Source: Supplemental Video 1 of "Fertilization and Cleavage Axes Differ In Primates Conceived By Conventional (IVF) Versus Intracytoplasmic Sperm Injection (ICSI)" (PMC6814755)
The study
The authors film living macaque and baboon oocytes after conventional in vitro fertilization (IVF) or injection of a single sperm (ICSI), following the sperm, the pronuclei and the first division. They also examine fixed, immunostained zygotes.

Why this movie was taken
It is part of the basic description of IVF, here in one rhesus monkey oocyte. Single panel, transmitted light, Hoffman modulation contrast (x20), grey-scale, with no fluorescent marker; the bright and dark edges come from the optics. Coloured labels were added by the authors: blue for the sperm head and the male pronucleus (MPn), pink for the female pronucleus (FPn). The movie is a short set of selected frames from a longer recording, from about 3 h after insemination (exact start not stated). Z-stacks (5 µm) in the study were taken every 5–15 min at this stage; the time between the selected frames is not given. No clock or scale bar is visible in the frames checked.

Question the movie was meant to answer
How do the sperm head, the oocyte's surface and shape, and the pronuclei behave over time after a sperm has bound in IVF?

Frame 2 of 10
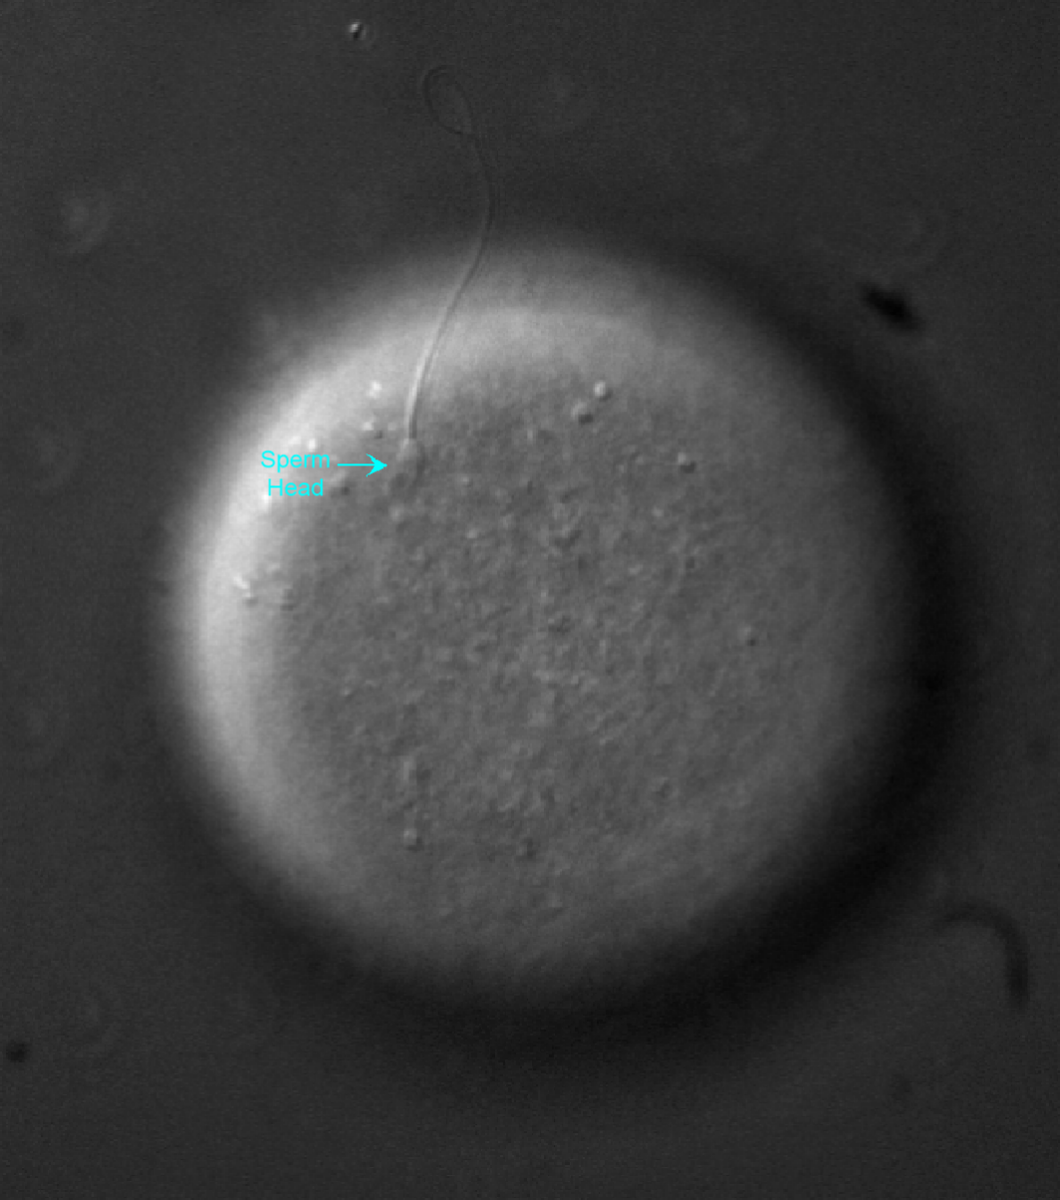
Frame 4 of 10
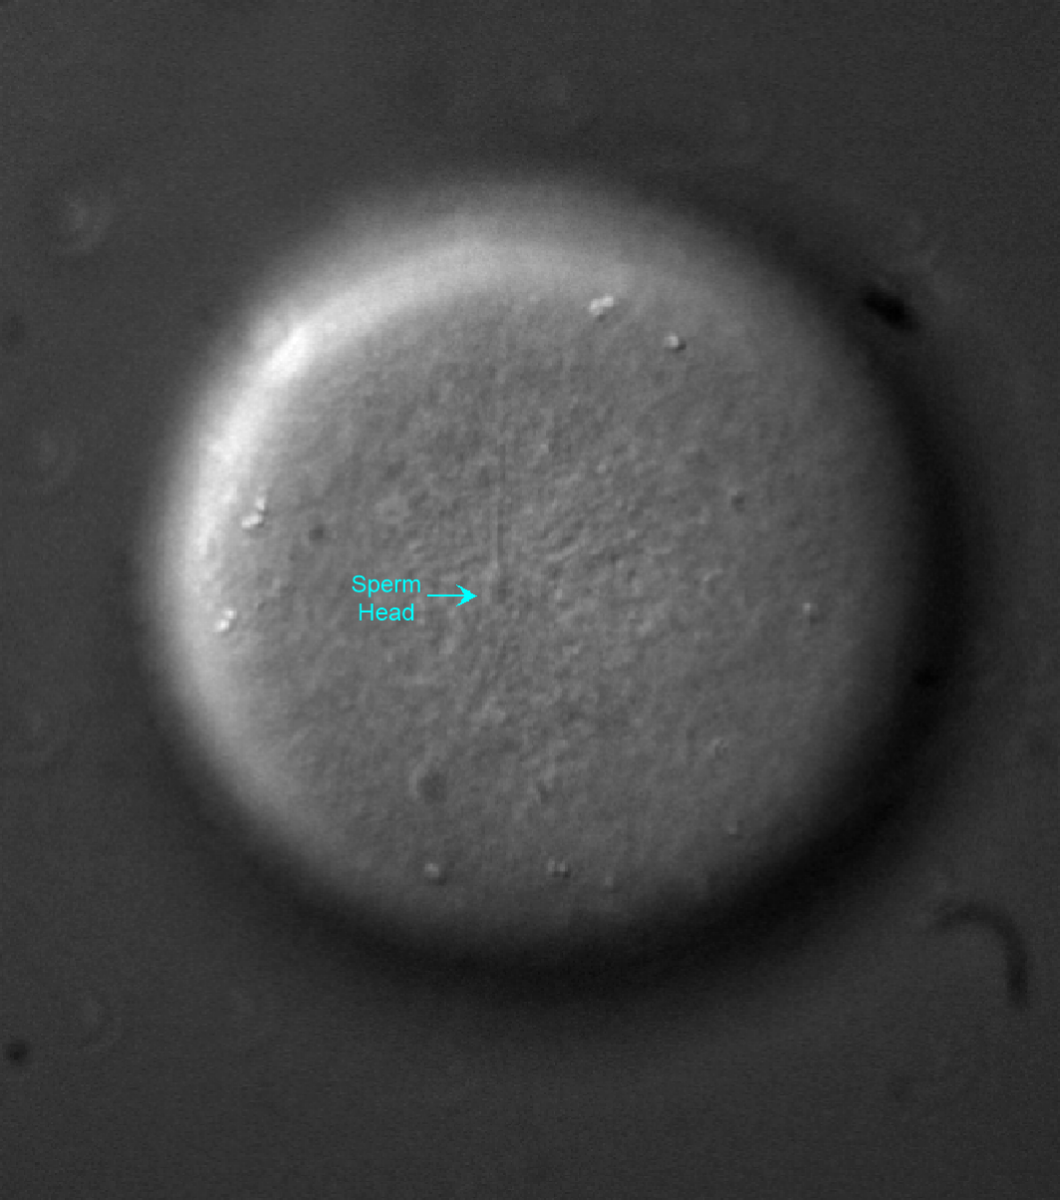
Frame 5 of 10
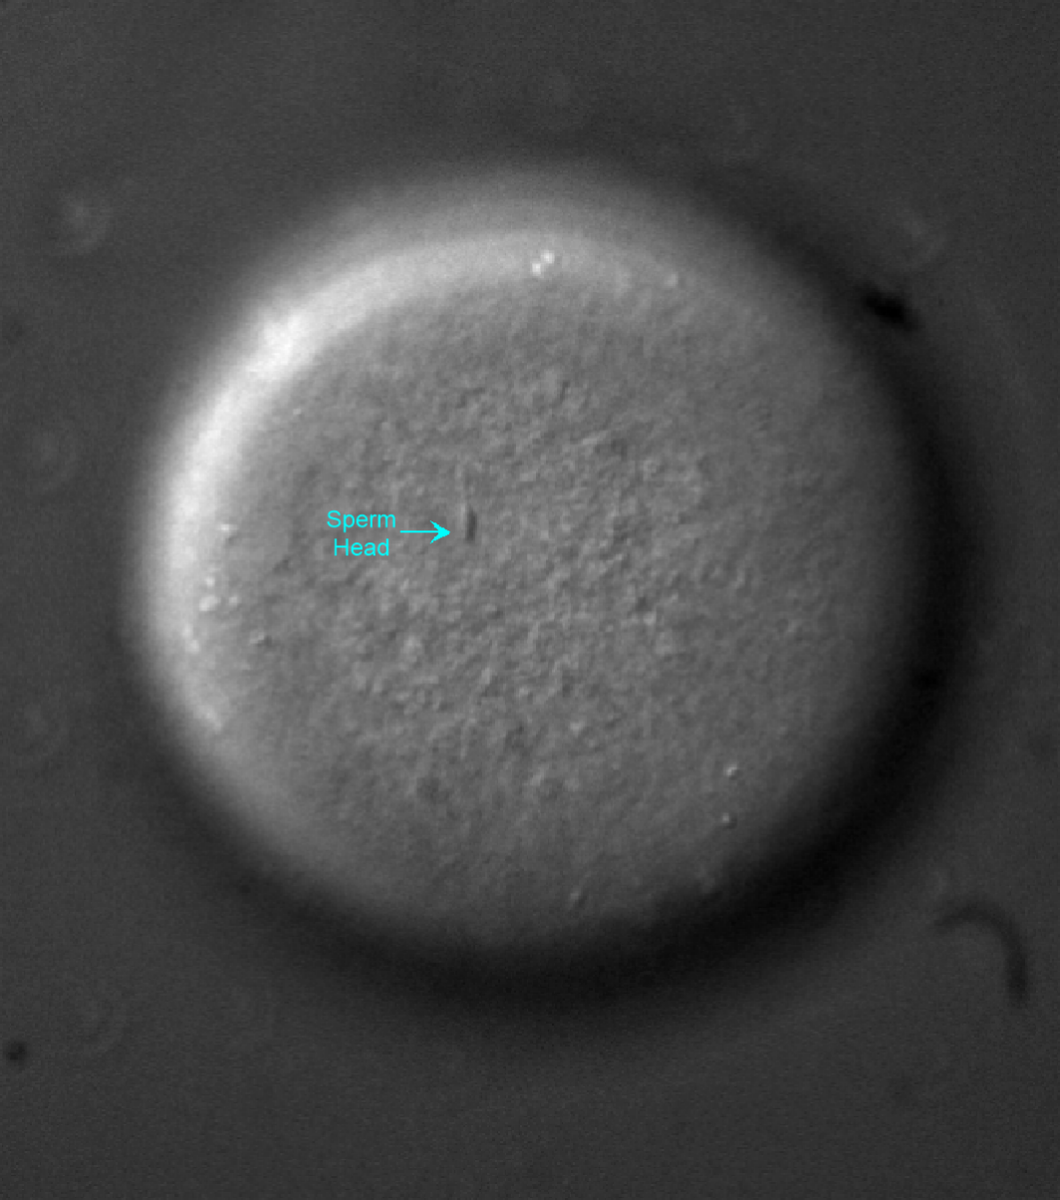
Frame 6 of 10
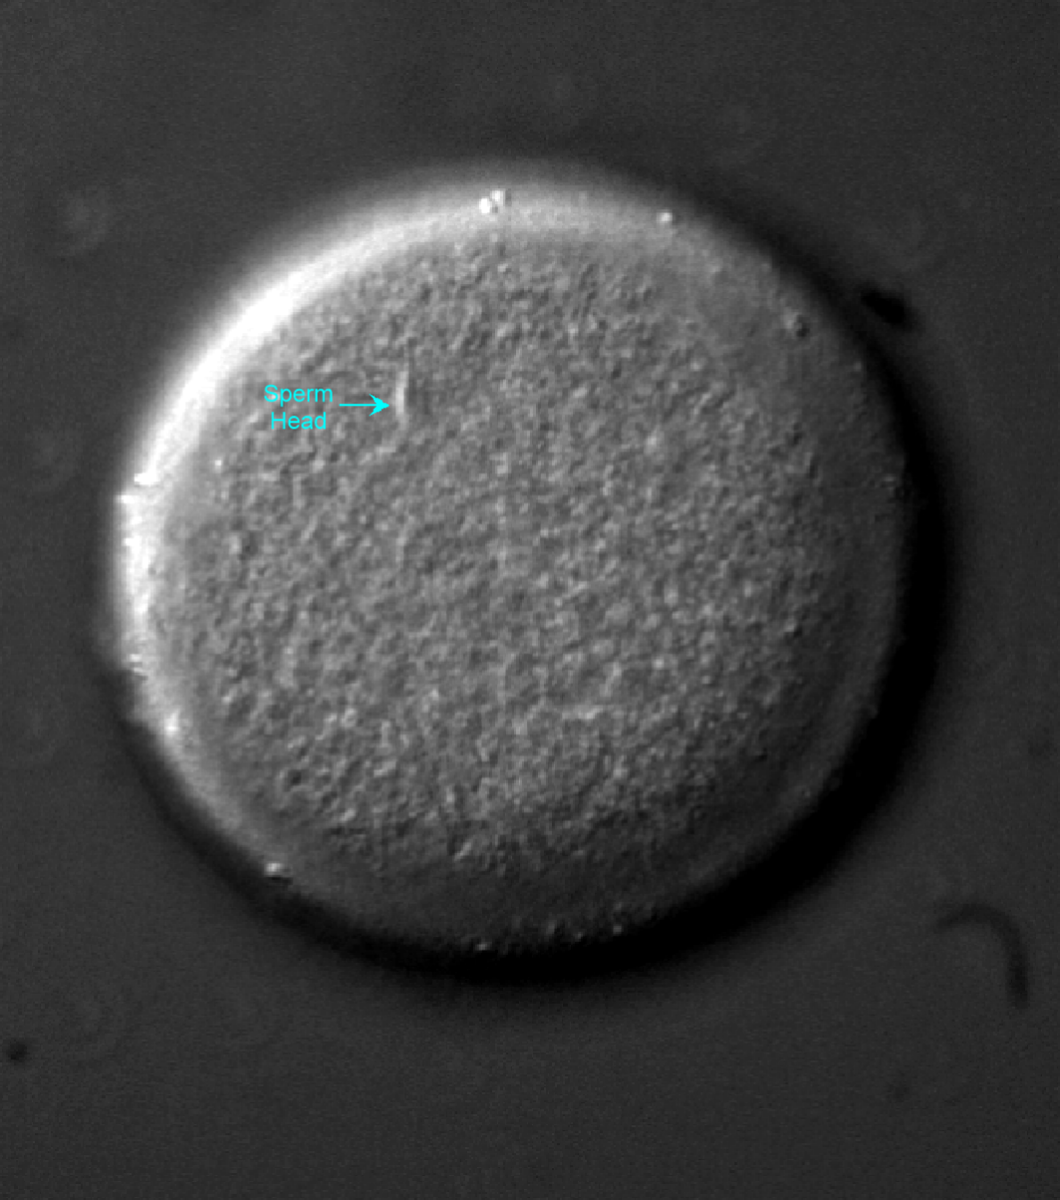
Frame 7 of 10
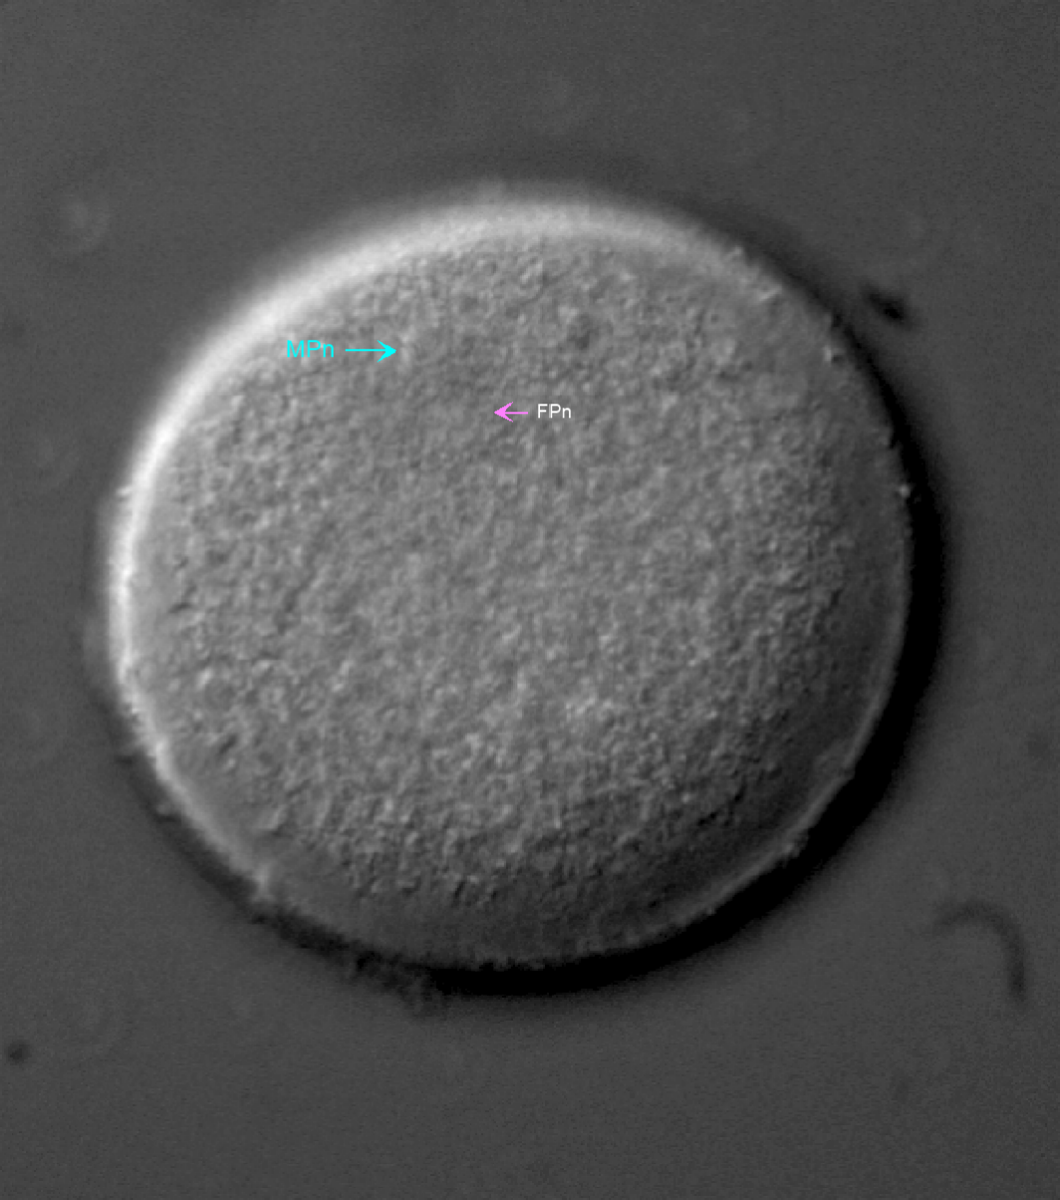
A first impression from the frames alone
The sperm's return toward the margin matches a roll of the whole egg or its cortex in direction and rough angle, so outward cytoplasmic expansion may not be needed. Seen: head and particle pair both move up and slightly to the same side in 4-5 and again in 5-6, and the head-tail axis hardly turns although the sperm moves tail-first. My rough contact-sheet measurements put the head at about 0.2 of the egg radius from centre in 5 and just over 0.5 in 6. If both objects lie on a sphere, head and pair each turn by about 11-12 degrees in 4-5 and about 22-24 degrees in 5-6. Uniform expansion cannot do this, because the outline grows only a few percent while the head's radial distance nearly triples. Inference: the sperm is anchored at the cortex and carried passively. There is an informative conflict: a head on the dome should be far above the egg's widest plane in 6, yet it is legible when the rim is sharp. If it were really at the equator, a rigid roll of this size could not have brought it there, and it must have moved relative to the cortex.

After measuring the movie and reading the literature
Bound sperm carried along by monkey egg surface
In one monkey egg a bound sperm head moves back toward the edge in step with one pair of surface specks, much as the authors describe (rotation of the egg's surface layer carries the sperm), but the other specks that can be followed do not fit a simple roll of the whole egg.

A sperm bound to a monkey egg travels toward the middle of the visible face and then back toward the edge. The first reader proposed that the way back is a passive ride on a rolling egg or cortex, with no need for outward expansion.

The test that would decide this, depth for the head and several specks, cannot be run on single planes. The substitute that could be run came out against a rigid roll: the rotation that carries the head and the bright doublet predicts 0 of 12 other marks in frames 4-5 and 0 of 7 in 5-6 within 12 px, no better than chance.

The basic motion is real. Dish debris stays put, while the head moves from 0.12 to 0.21 to 0.51 of the egg radius, turning about 11° and then 20°. The angle between head and doublet stays at 47-50°. Uniform expansion cannot do this, because the outline grows only a few percent.

But the doublet is 1 of 2 marks that could be linked by hand. The other, a speck beside it, separates from it from 12° to 20° to 27°, and no choice of centre, radius or flattening makes all three rigid. A blind search finds no rotation better than scrambled data, although it recovers planted rotations and frames 9-10. Between frames 3 and 4 the head and doublet, if it is the same doublet, also change angle strongly. Speck identity is inferred throughout.

Fig. 1 adds a companion focal plane, where the female pronucleus barely moves from 8:00 to 9:15 by my reading. That argues against a turn of about 32° of the whole egg, but the pronucleus can migrate and its depth is unknown. The focus conflict is weaker than stated: the rim in frame 6 is half as sharp as in 9-10.

The main idea is already in the paper. The Fig. 1 legend says cortical rotation moves the attached head, and the Discussion invokes bulk membrane flow; only the video legend speaks of expansion. Surface transport of sperm is also known in mouse.

My reading, for this one egg: a sperm carried by a locally deforming cortex (about 50%), with a whole-egg roll or independent sperm movement at about 20% each. What is seen is co-movement with one doublet; attachment, force and mechanism are untested. Two other movies were opened and neither tests it.

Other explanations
1. Whole-egg rigid roll (about 20%). For: head and doublet fit one rotation; 3 of 12 other detections within 20 px in 4-5 sits at the upper edge of chance; no zona is visible, so the egg could turn. Against: neighbouring speck, 0 of 12 and 0 of 7 within 12 px, chance-level blind search, little movement of the female pronucleus. It survives if the odd speck is misidentified or loosely attached and the focus change hid others.
2. Sperm moving independently of the surface, with the doublet match a coincidence (about 20%). For: only one matching mark; the 16° to 50° change in 3-4; gliding seen after ICSI in Video 3. Against: constant head-doublet angle over both intervals of 4-6; the authors see attachment in the full recording.
3. Uniform outward expansion as sole cause (under 5%). Against: head radius rises 0.12 to 0.51 R while the fitted outline grows about 8%, part of it focus. Uneven local expansion is not excluded and overlaps with the best explanation.
4. Drift or focus artefact alone (about 5%). Against: fixed debris and moves of about 65-140 px. For: focal plane differs between 5 and 6.

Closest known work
Nearest: PMC6814755 (source, opened). Same egg, same conclusion that cortical rotation carries an attached sperm. Left over: the angles, and the speck that does not follow.
PMC8404465 (opened at passages): mouse; bound sperm, and paternal chromosomes after fusion, move along the egg surface away from maternal chromosomes; the authors test F-actin and propose surface or cytoplasmic flow. Same: sperm carried along the surface. Differs: species, timing, tracking against the spindle.
PMC7864974 (opened at passages): mouse; male pronucleus moved inward by the flattening fertilization cone. Different direction; no cone reported in these primates.
PMC5335560 (abstract only): whole mouse eggs rotated by beating bound sperm; a known whole-egg rotation, unlikely driver at 8-9 h here (inference).
PMC8713988 (abstract only): zygote shape and area cycles in mouse and human; not sperm carriage.

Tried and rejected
Circle fits to the blurred rim in frames 4-5 gave focus-reduced radii (353-358 px, residual 23-25 px), so a radius of about 390 px with jitter was used. Rotation fits to hand-linked triples were poor in 3 of 3 intervals (22-57 px rms). Blind rotation search at chance in 3 of 3 intervals, controls working. Head-doublet rotation tested on other detections: not above chance. Free centre, radius and flattening did not rescue a rigid triple. Patch correlation in Video 3 too weak. No µm scale used: A6 and A12 show the same egg and time at different magnification.

